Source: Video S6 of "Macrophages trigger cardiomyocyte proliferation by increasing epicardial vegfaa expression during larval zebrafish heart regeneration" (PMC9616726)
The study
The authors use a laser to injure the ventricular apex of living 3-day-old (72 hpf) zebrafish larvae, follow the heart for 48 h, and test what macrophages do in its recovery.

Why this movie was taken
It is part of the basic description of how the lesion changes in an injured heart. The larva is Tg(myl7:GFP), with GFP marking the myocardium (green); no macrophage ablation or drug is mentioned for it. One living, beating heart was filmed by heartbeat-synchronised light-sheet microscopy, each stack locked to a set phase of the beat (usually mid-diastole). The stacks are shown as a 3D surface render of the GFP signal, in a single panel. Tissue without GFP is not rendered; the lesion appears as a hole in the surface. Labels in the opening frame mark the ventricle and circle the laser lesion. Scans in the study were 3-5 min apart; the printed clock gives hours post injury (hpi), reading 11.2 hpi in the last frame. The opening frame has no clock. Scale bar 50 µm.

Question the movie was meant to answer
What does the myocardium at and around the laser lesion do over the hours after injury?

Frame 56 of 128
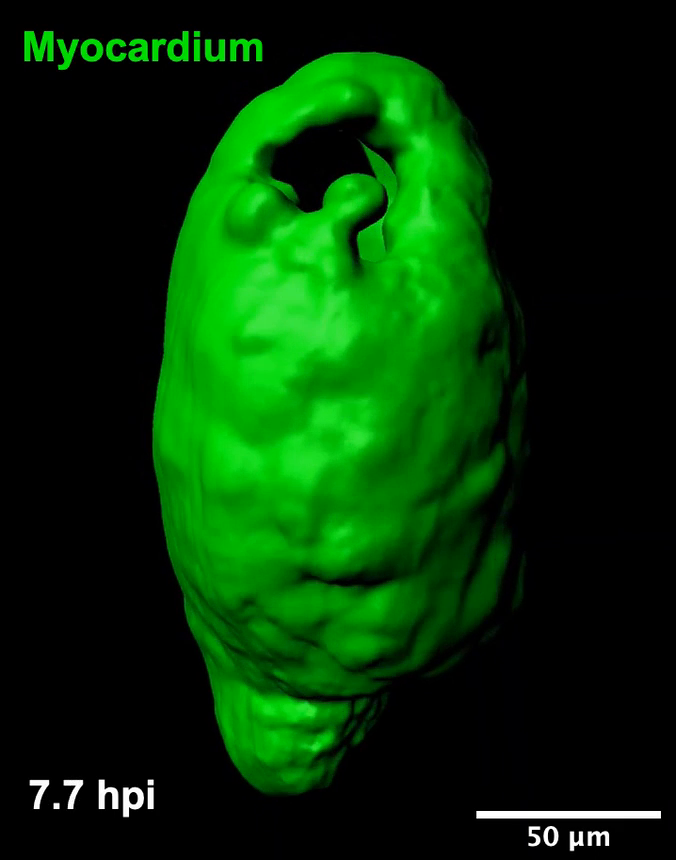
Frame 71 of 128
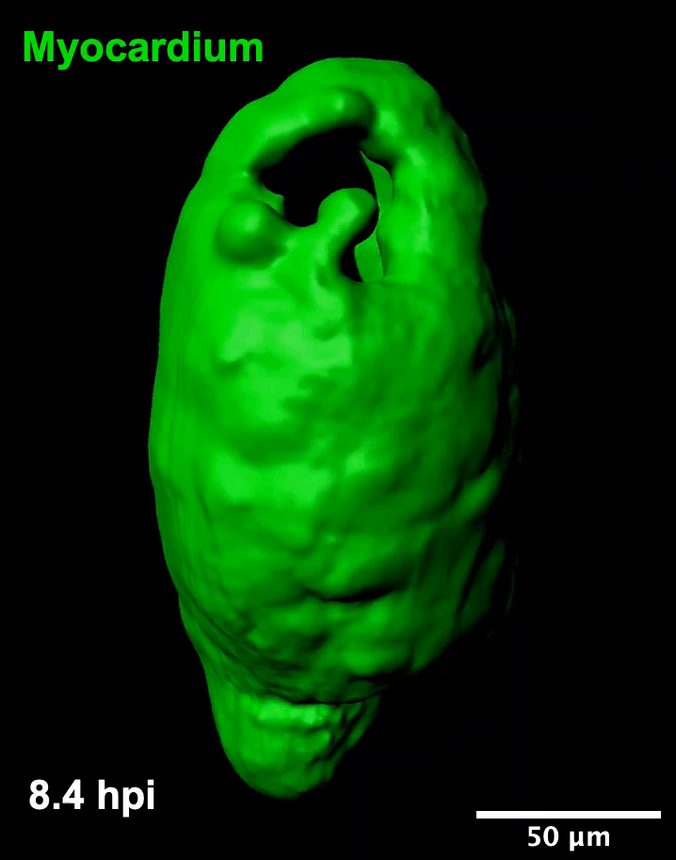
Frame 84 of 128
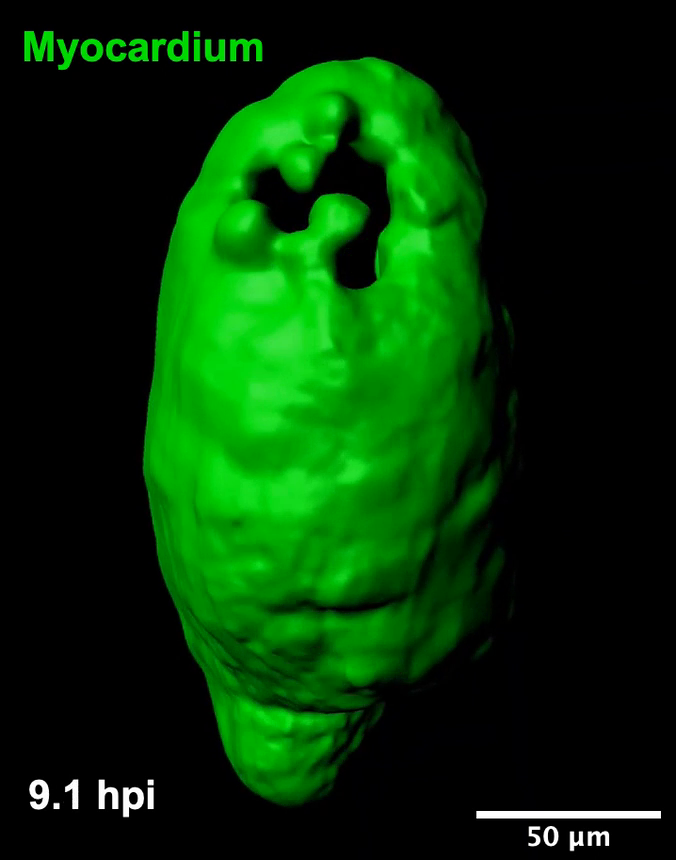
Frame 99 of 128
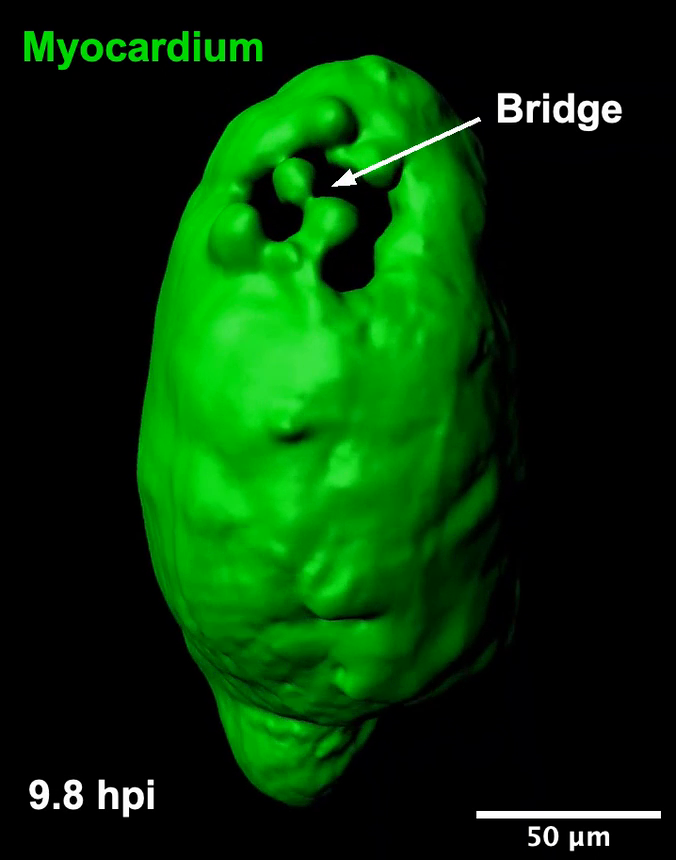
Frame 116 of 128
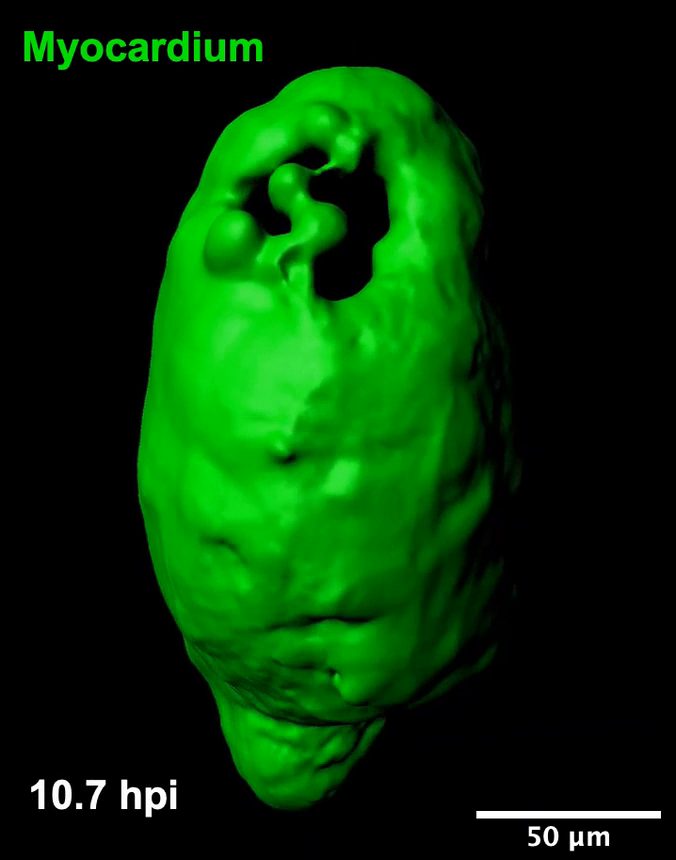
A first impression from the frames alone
The future bridge cell is seen as an island before its stalk, with a tail toward its later partner. Seen: the piece appears detached, at 8.7 hpi a thin tail points to the basal bud head, and a rim-attached bud occupies the place at 8.8. Stable contact with the same basal bud comes only at about 9.3. Inference: a process thinner than the render can show may have linked the partners more than half an hour before the visible join, so contact could be guided by a fine tether, not chance collision. Alternatives are a deeper trabecular strand moving up or a GFP-positive fragment.

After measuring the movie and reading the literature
Heart repair bridge seemingly touched, parted, then rejoined
In one healing fish heart, a scrap of muscle appears in the wound, seems to touch its future partner in a single scan, then stands apart for four scans before joining for good, but the surface drawing makes and breaks thin links so readily that a real thread is neither shown nor ruled out.

The deciding test could not be run: the raw GFP between the two partners is not available. What follows rests on one bridge in one heart.

After laser injury, buds of surviving heart muscle reach across the hole and join; the paper reports this. The first reader saw one partner first as an island with a tail toward the other, and proposed that a fine thread guided them.

What is seen: stacks are held for 2-3 frames, so the range holds seven. The island is free in one (8.6 hpi). In the next (8.7 hpi) its tail, about 1 um thick, meets the basal bud in projection at every threshold tried. In the next four, a rim-attached bud stands 1.4-2.2 um away. In the seventh (9.3 hpi) they join at nearly the same point. So the observation is partly confirmed: an early contact in 1 stack, followed by 4 stacks apart.

What is untested is the cause. Between 8.7 and 8.8 hpi, 10 um of black between rim and island fills in one step, and the bud then barely changes. That looks like tissue crossing the cut-off of an intensity-thresholded surface more than growth. Yet my control partly went against this: the heart's outline changes by only 1% at that step, and the bud's jump is about 3.6 times any other after frame 46. A global shift is therefore not supported, and a local change in brightness, depth or position is required. The island's straight lower edge also stays unexplained.

A second control cuts both ways. Another thin strand in this lesion is joined in 6 of 9 stacks and switches four times in eight steps. Single-stack contacts are thus unreliable; equally, the render may drop a real thin link, so the four open stacks do not refute a tether.

I keep a rendering effect on a real bud as likeliest (about 55%), with a deeper or fast-moving strand (20%), real early contact (17%) and debris (8%) behind it.

Of three other movies viewed, only Video S7 shows bridging, and it cannot resolve a thread. Fig. 3G and Fig. S2D show buds, bridge and junctions, not the island or early contact. Comparing by eye, Fig. 3G's clock may disagree with the movie's, so the 37-min lead is provisional. The nearest other paper opened, PMC12019606, shows filopodia-like cardiomyocyte protrusions in adult slices. Guided joining remains an idea, not a finding.

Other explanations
Real thin tether, or touch-part-rejoin: about 17%. For: same site, gap 0 at three thresholds. The second strand also joins for one stack (106), opens for two (109, 111) and then joins for three, and drops out once more at 121 while its stump persists, so the render may hide a real thin link and the open stacks 79-86 do not refute a tether. Against: contact in 1 stack, open in 4; projected contact is not contact in depth; the second strand equally shows that a one-stack join is unreliable.

Deeper strand moving into view, or fast real movement of the bud: about 20%. For: abrupt local appearance without a global change; nothing is rendered behind the island, so an end-on stalk would be hidden. Against: same lateral tip position, stable size from 8.8 hpi.

Loose GFP-positive debris: about 8%. For: debris occurs after this injury. Against: a bud occupies the spot in the next stack, and the piece is not seen to leave.

Splice, repeat or drift: not supported; the clock is monotonic and the basal bud top moves 188 to 194 px over frames 74-86.

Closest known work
PMC9616726 (source, opened): same heart; budding then adhesion. Left over: the island, one-stack contact, parting.
PMC12019606 (opened at passages): nearest other paper. Border-zone cardiomyocytes in adult zebrafish heart slices extend and retract filopodia-like structures into injured tissue (maximum 0.26 um/min). Same: thin dynamic protrusions. Differs: adult slices, collagen; the passages read do not show two opposing buds linked by a thread.
PMC8916774 (abstract opening only): endocardial protrusions touching cardiomyocytes in development.
PMC11947472 (abstract opening only): selective adhesion in Drosophila heart cell matching.
Beisaw 2020: seen as a citation only.
Nothing new is established here; tether-guided joining stays an untested idea not met in 10 searches' worth of titles and abstracts or the passages read.

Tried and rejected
Re-thresholding rendered frames (15-80): no link seen in the open stacks, but not a test, because sub-threshold GFP was never drawn. Global threshold or phase shift at frame 79: not supported, silhouette +1.06%. Fixed block edge as cause of the straight lower edge: similar edges move with tissue over frames 44-76, so not supported. Video S7 as tether test: red signal in one fixed lesion box rises from 21-23 (frames 1-31) to 57-102 (frames 71-120), but the heart moves, so this says nothing about a thread. Literature searches gave no tether-guided match.

